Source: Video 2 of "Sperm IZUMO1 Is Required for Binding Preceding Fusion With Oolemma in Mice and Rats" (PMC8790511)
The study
IZUMO1 is a sperm membrane protein that becomes exposed on the sperm surface during the acrosome reaction; its egg-surface partner is JUNO. Earlier work used knockout mice. Here the authors disrupted Izumo1 in rats with CRISPR/Cas9 (7-bp deletion) and examined how the sperm interact with eggs in vitro.

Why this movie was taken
It records sperm from Izumo1 knockout male rats with eggs (large round cells) whose cumulus cells and zona pellucida were removed with hyaluronidase and collagenase, about 5 h after insemination. Sperm were preincubated for 1 h in HTF medium and added at 100,000 per mL in 100 µl drops. A companion movie shows heterozygous control sperm. Single-panel transmitted-light view, with no fluorescent marker; the eggs are not labelled. Frame interval, total real time and scale are not stated.

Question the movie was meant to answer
How do the sperm behave around and in contact with the surface of the zona-free eggs at this time?

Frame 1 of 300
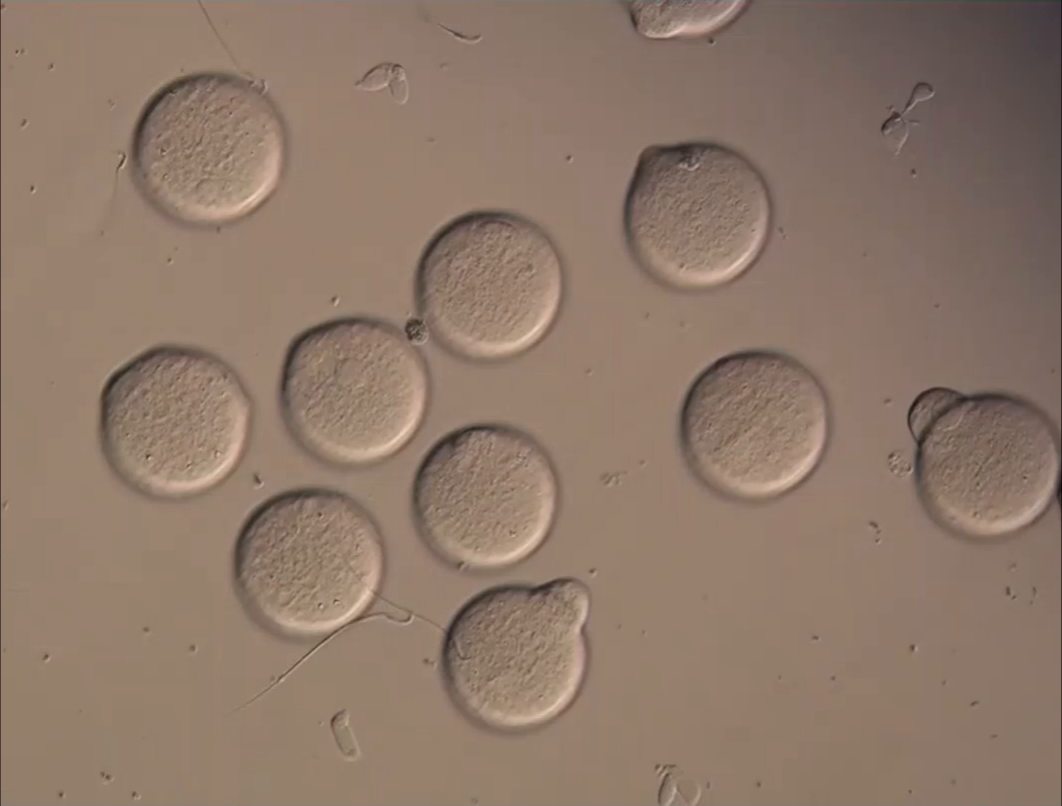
These are rat eggs stripped of cumulus and zona, so the sperm meet the egg plasma membrane directly. Normally, a capacitated sperm undergoes the acrosome reaction, IZUMO1 becomes exposed on its head, and IZUMO1 binds JUNO on the egg. This adhesion holds the membranes together for fusion, after which the sperm head enters the cytoplasm and the egg activates. In mice, sperm lacking IZUMO1 fail to fuse. With the zona gone, the movie tests whether rat knockout sperm can still hold onto the egg or only brush against it.

About 5 h after insemination, the eggs look intact, with evenly granular cytoplasm, and their surfaces are largely free of sperm. The few sperm visible have the hooked head and long tail typical of rat. Two lie by the lower pair of eggs: one has its head in the gap between them, and the other's head overlies the lobed egg while its tail reaches back toward the neighbour. At the upper-left egg, one sperm lies close beside the margin and another has its front end at the upper margin; one more is free in the medium near the top. Overlap in projection does not prove attachment, and one frame cannot show motility. The lobes on some eggs may be polar bodies or cortex bulging over the meiotic spindle; rat eggs often activate spontaneously, so these are not evidence of fertilization.

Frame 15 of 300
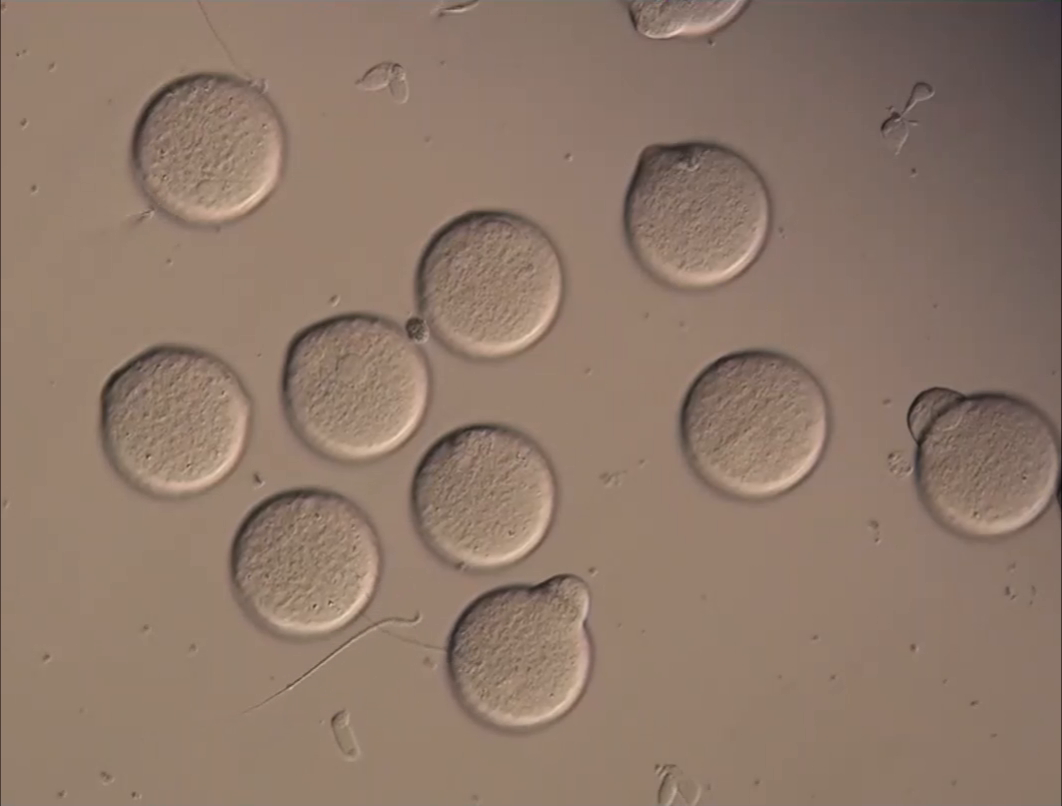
The knockout sperm are alive and still beating 5 h after insemination, so any failure to fuse here isn't simply because they are immotile. Dynein-driven sliding of axonemal microtubules bends the flagella. The sperm in the gap between the lower eggs flexes its tail from curved to nearly straight and back, and its head creeps forward through the medium, touching neither egg. It is probably an inefficient swimmer, perhaps slowed by friction with the dish.

The second sperm's tail swings repeatedly between the two eggs while its front end stays over or against the lobed egg. That would fit a tethered head, but the head is hard to follow and could lie above or below the egg. The two eggs it spans have already begun to separate, by about 5% of an egg diameter. At the upper-left egg, one sperm moves from the side to the lower margin, its head overlying the edge on one beat and swinging clear on another, which suggests loose, shifting contact rather than firm adhesion; another keeps its place at the upper margin. No sperm head visibly enters an egg.

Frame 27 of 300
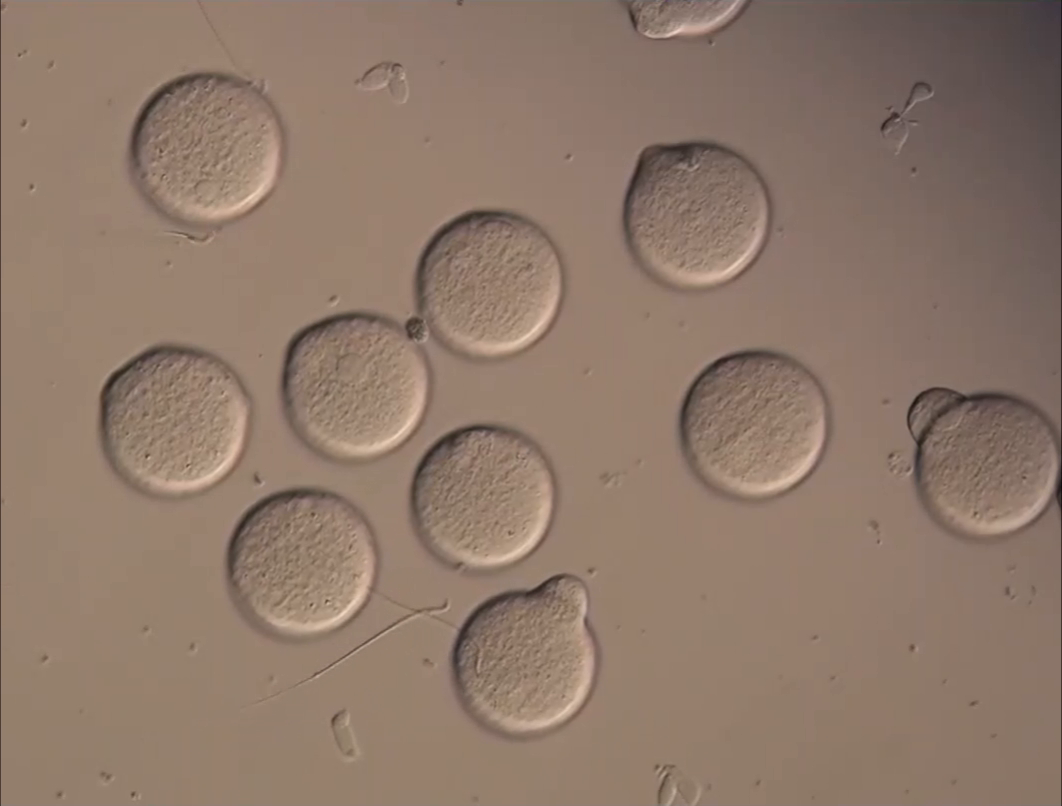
The second sperm's beat seems to be moving the eggs. Its tail spans the gap between the two lower eggs as it bows and straightens, and the lobed egg drifts one way while its neighbour drifts the other, widening the gap by about 12% of an egg diameter since the start, while most other eggs stay put. The flagellum is probably acting as a strut or paddle. Pushing alone could do this, so it does not prove that the membranes adhere. The head's outline shows more clearly over the lobed egg and changes orientation, suggesting a head that turns or rolls against the surface. In projection this cannot be read as entry into the cytoplasm.

At the upper-left egg, the lower sperm has again moved and reoriented along the margin, supporting weak, shifting contact. The upper one's tail keeps nearly the same posture, so its fixed position may reflect poor motility rather than binding. The sperm in the gap extends forward as it straightens, its head still free.

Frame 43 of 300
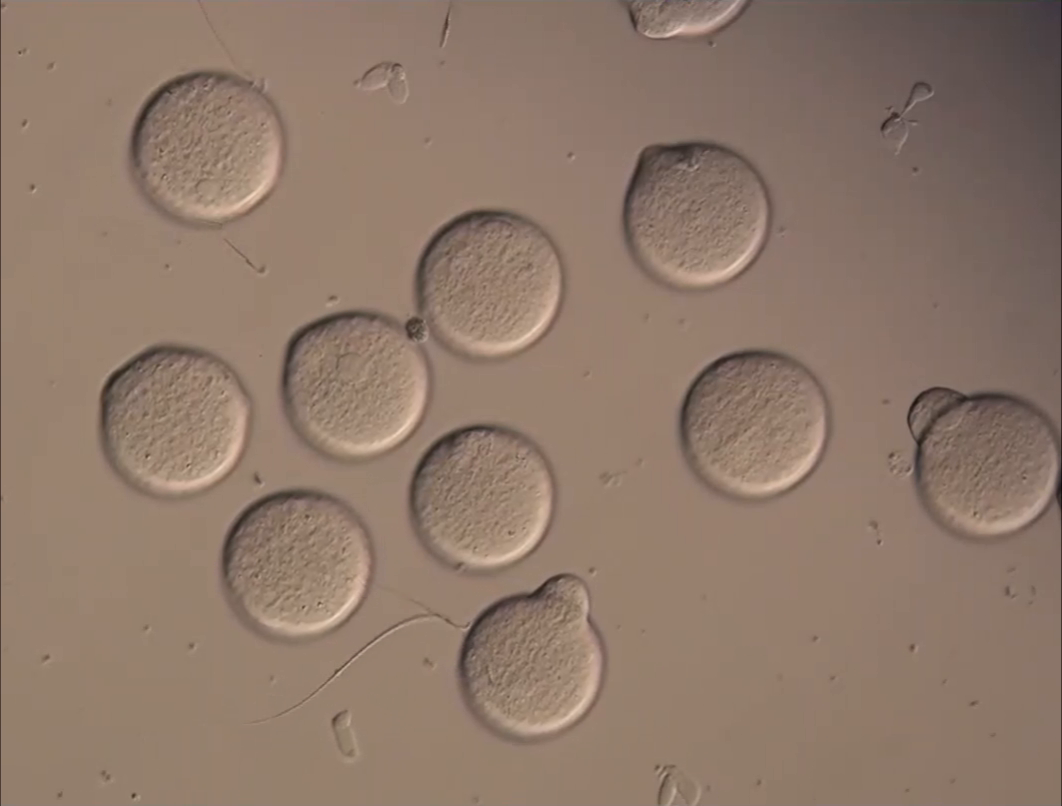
A knockout sperm now reaches an egg under its own power. The sperm in the gap keeps bending and straightening its flagellum and makes slow net progress, until its hooked head meets the margin of the lobed egg. This is first apparent contact, and it says nothing yet about binding.

At the upper-left egg, the lower sperm turns from lying along the margin to pointing outward, its head now clear of the egg while its tail still reaches the edge. Its head therefore isn't held there, as expected if stable adhesion is missing, though control sperm may also make such brief contacts.

The second sperm still beats between the lower eggs, whose gap is now about 20% of an egg diameter wider than at the start. This began before the gap sperm's head arrived, so the spanning tail remains the likelier pusher. Its head still overlies the lobed egg without visibly entering. Near the top, a sperm swims back into view, perhaps the one that was there in the first frames.

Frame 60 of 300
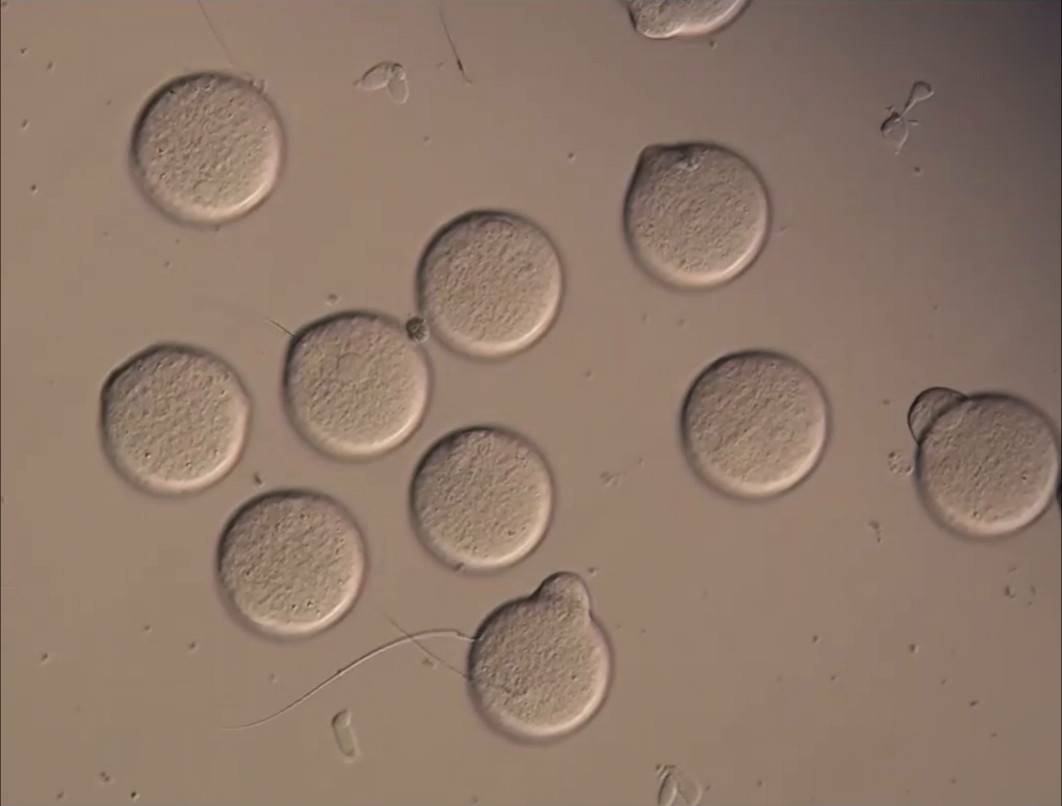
A knockout sperm has now left one egg and apparently moved to another. The lower sperm at the upper-left egg swims clear of the margin, turning and bending across open medium. By the end, a thin tail projects from the edge of the next egg in the cluster, very probably the same cell, since its head was close to that egg a few frames earlier. This strengthens the case for reversible contact: whatever held it at the first egg, if anything did, was weaker than its own thrust.

The gap sperm behaves differently. Its head stays at or close to the lobed egg's margin through repeated beats and keeps up as that egg moves away. Adhesion could explain this, but so could forward thrust pressing the head against the egg, and that thrust may now add to the push from the second sperm. The gap between the lower eggs has widened by nearly 30% of an egg diameter since the start. The second sperm's tail still swings between the eggs while its head overlies the lobed egg, with no sign of entry.

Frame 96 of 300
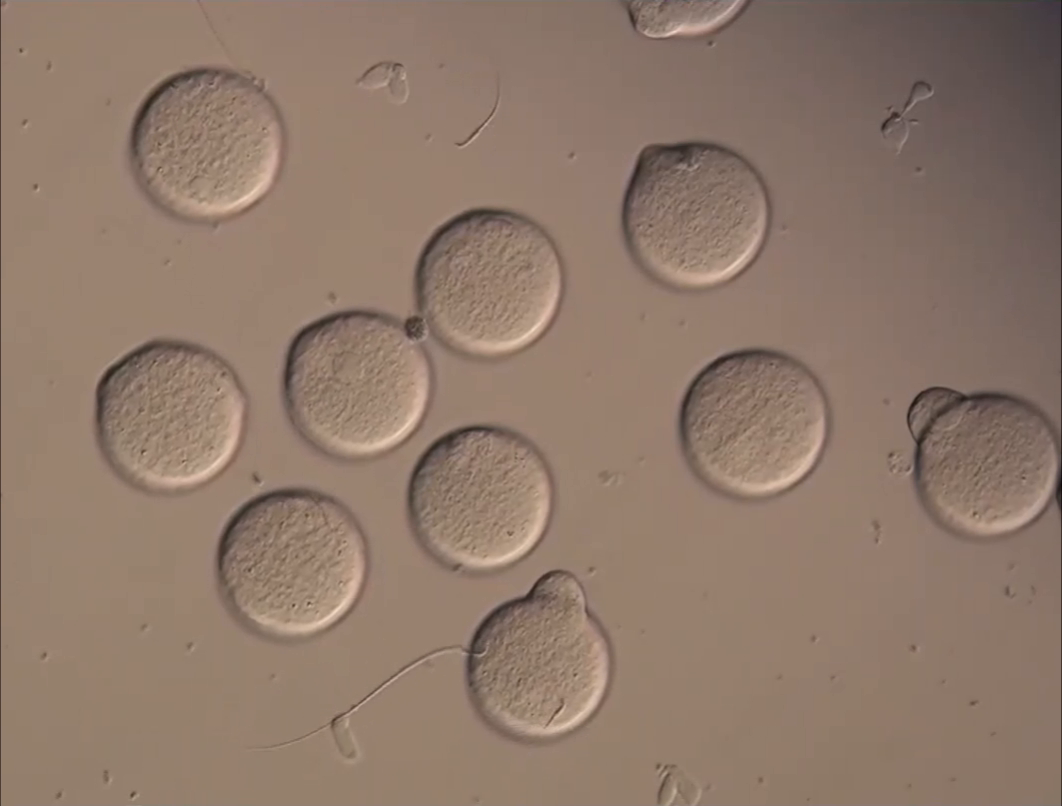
Two knockout sperm now travel past or over egg surfaces instead of staying where they touched, which fits brief contact without stable adhesion. The roaming sperm at the cluster egg swings its head between open medium and that egg's edge, slides down the side facing the leftmost egg and leaves the lower margin. It then swims on, and from about frame 92 its head overlies the edge of the lower-left egg, already its third.

The second sperm's tail straightens, leaves the gap and shifts over the lobed egg. Around frame 90 its hooked head projects beyond the far lower margin, and by the end it swings back over the egg as a short dark segment. This weakens my earlier idea that its head was tethered. It has glided above or below the egg; it did not enter.

The gap sperm is the exception. Its front end stays near the same place and now slightly overlaps the lobed egg, while its tail goes on bowing and straightening. Adhesion remains possible, but continued thrust could also keep it there. Both lower eggs stop drifting apart near frame 61, about when the second sperm's tail no longer reaches the lower-left egg. That timing supports the tail as the pusher.

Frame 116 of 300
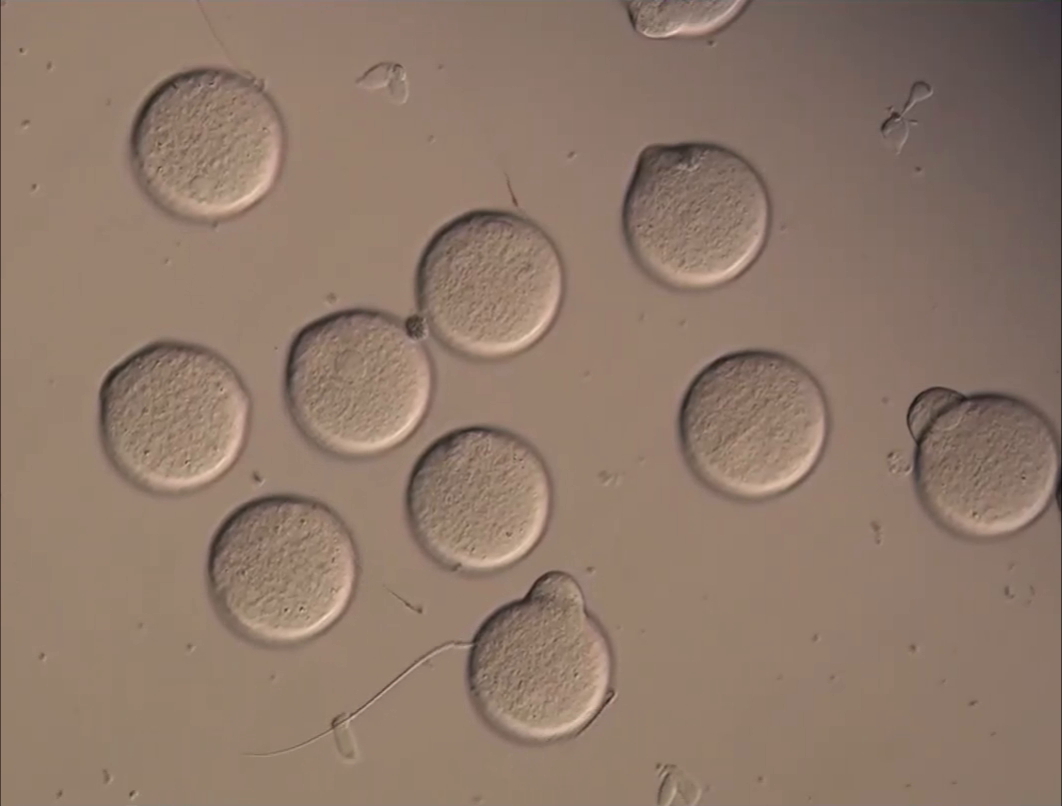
The roaming knockout sperm now passes a further egg without being captured, strengthening the case that its contacts lack lasting adhesion. Its tail trails from the cluster egg as its head overlies the lower-left neighbour, then the head moves to that egg's far margin, swings on and off it, and ends free in the medium, pointing toward the lobed egg. Parts of it drop out of focus along the way, so it may have swum over or under the egg rather than along its membrane. The lower-left egg, at rest since about frame 61, moves again as this sperm passes, by about 7% of an egg diameter and away from the beating flagellum, which probably pushed it.

The second sperm's hooked front swings in and out across the lobed egg's lower edge, then lies along that margin. Gliding outside the egg explains this; entry does not.

The gap sperm remains the exception, its front end still at the lobed egg's margin, with adhesion and thrust both possible. Another sperm bends and turns while nosing up to the upper cluster egg, without clear attachment.

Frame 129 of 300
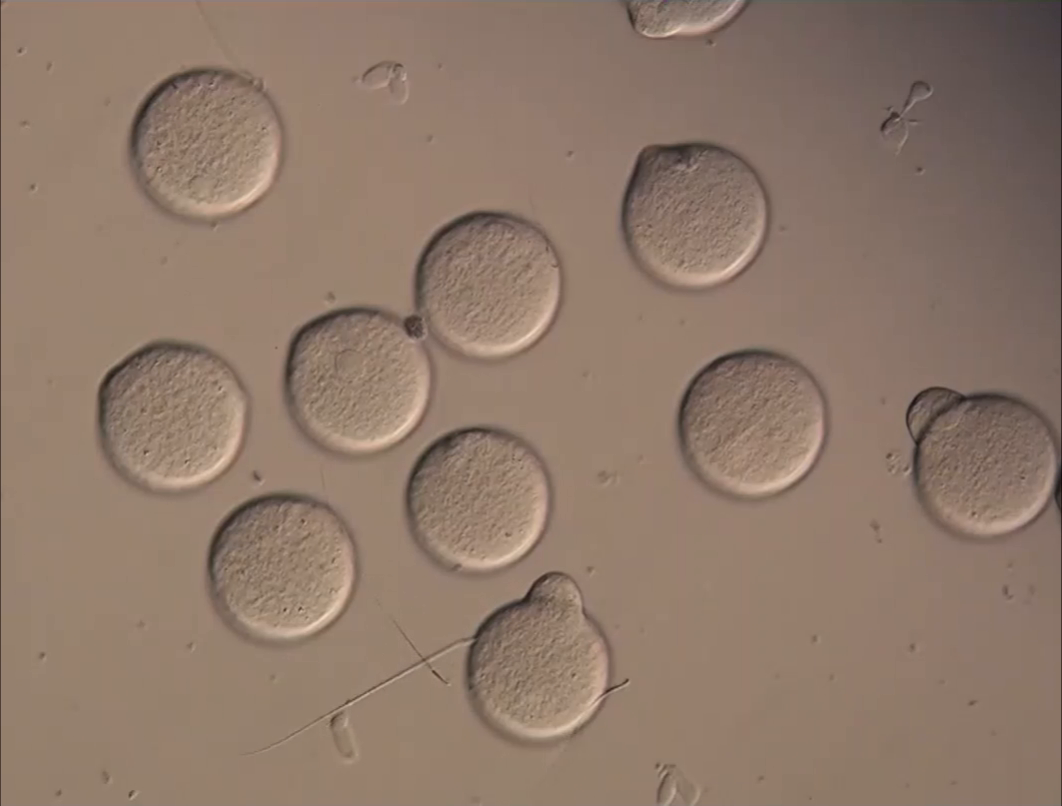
The knockout sperm keep swimming from surface to surface, and most of their heads are not held by any egg. The roaming sperm straightens and bends past the lower-left egg, its tail overlying that egg's margin, then drives its head across the gap sperm's tail and ends close to the lobed egg without clearly touching it. The second sperm swings its hooked front end from along the lobed egg's lower margin to pointing outward. Its head is therefore free while the rest lies above or below the egg, further evidence against a tethered head.

The sperm at the upper cluster egg shifts from nosing at the top to the upper-right edge, its front swinging between overlying the egg and projecting past it. That looks like sliding contact, not fixed adhesion or entry.

The gap sperm's front stays put while its tail alternates between bowed and straight, so it is still beating. Weak motility alone now explains its position less well, but adhesion and thrust against the egg remain hard to separate.

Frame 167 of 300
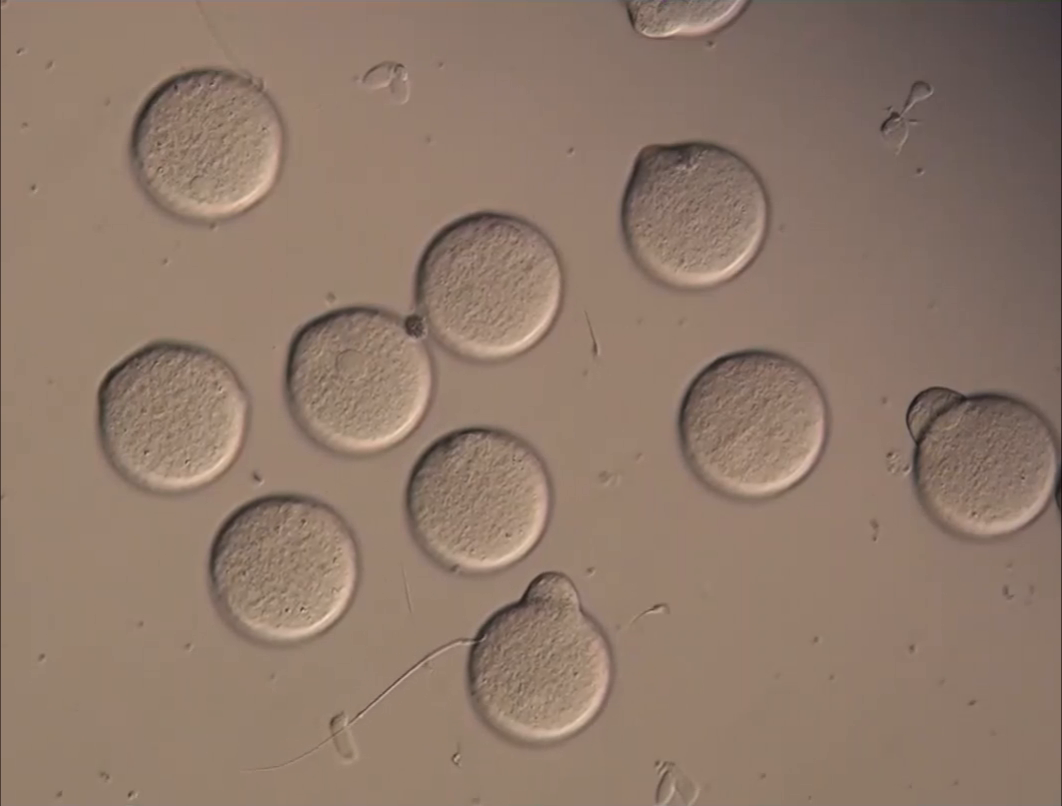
Three knockout sperm now leave egg surfaces they had been touching or crossing, the clearest sign so far that their contacts do not mature into lasting adhesion. The second sperm slides off the lobed egg and swings upward through the medium, ending with its hooked head free beside that egg. Because the head emerges intact, earlier overlap was not entry. The sperm at the upper cluster egg briefly returns to the margin, straightens along it, then swims down and away. The roaming sperm crosses beneath or over the gap sperm's tail and passes the lobed egg, its head ending below the crossing.

Flagellar thrust apparently breaks whatever weak contact forms, if adhesion forms at all, as expected without IZUMO1–JUNO binding. In the companion movie, by contrast, many heterozygous sperm keep their heads at the egg surface while their tails beat.

The gap sperm still keeps its front at the lobed egg while its flagellum bows and straightens, bending sharply near the margin. The head may be pivoting on a weak, IZUMO1-independent attachment, but thrust, or its tail catching on the object it crosses, could also keep it there.

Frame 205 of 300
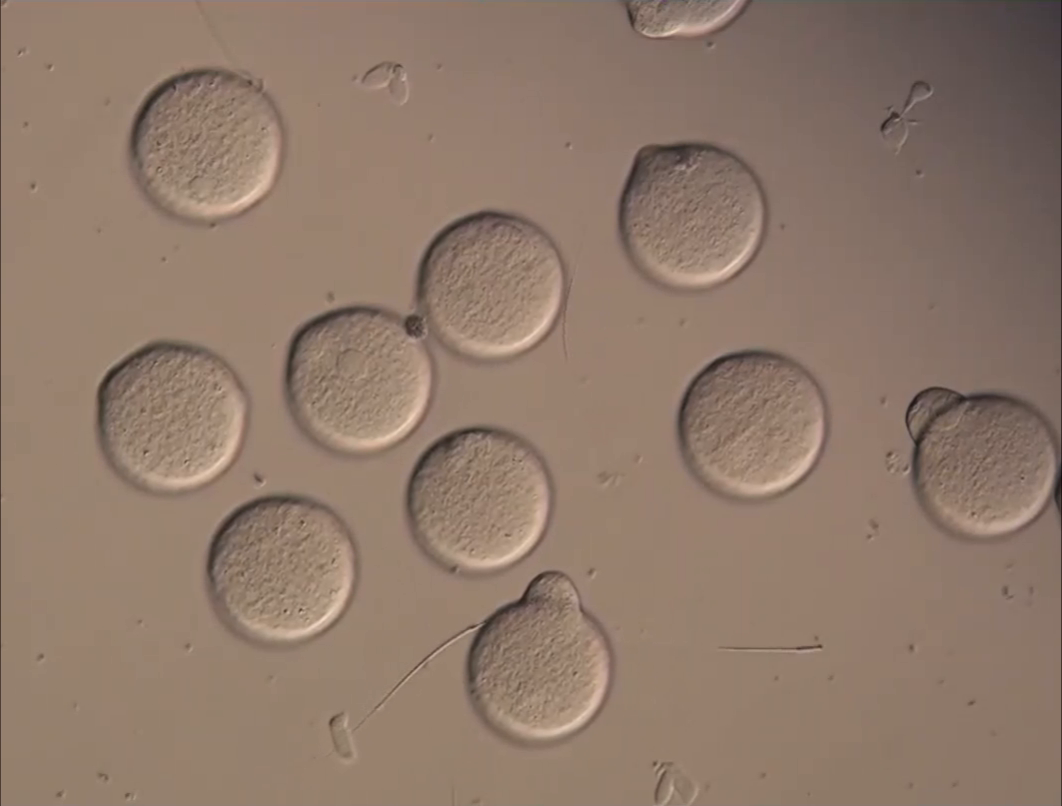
The knockout sperm keep the pattern of passing encounters without capture. The second sperm, which crossed over or under the lobed egg, now swims well away into open medium, alternating between a hooked, bent front and a nearly straight tail. Losing IZUMO1 has therefore not cost it its motility, and its earlier contact has left it free. The roaming sperm also leaves: its tail passes down beside the lobed egg, then largely disappears, probably out of focus.

The sperm that left the upper cluster egg swims on with its hooked head pointing away, bending strongly. Its front then drops out of focus, and what comes to lie along that egg's side is its tail, not its head. This is the trailing flagellum brushing the egg, not renewed head contact.

The gap sperm still meets the lobed egg, but its meeting point shifts along the margin with the beat and ends nearer the lobe. That argues against one rigid attachment point. Its far tail has faded from view; it may have slid forward, or its tail tip may have left the focal plane. Neither indicates entry.

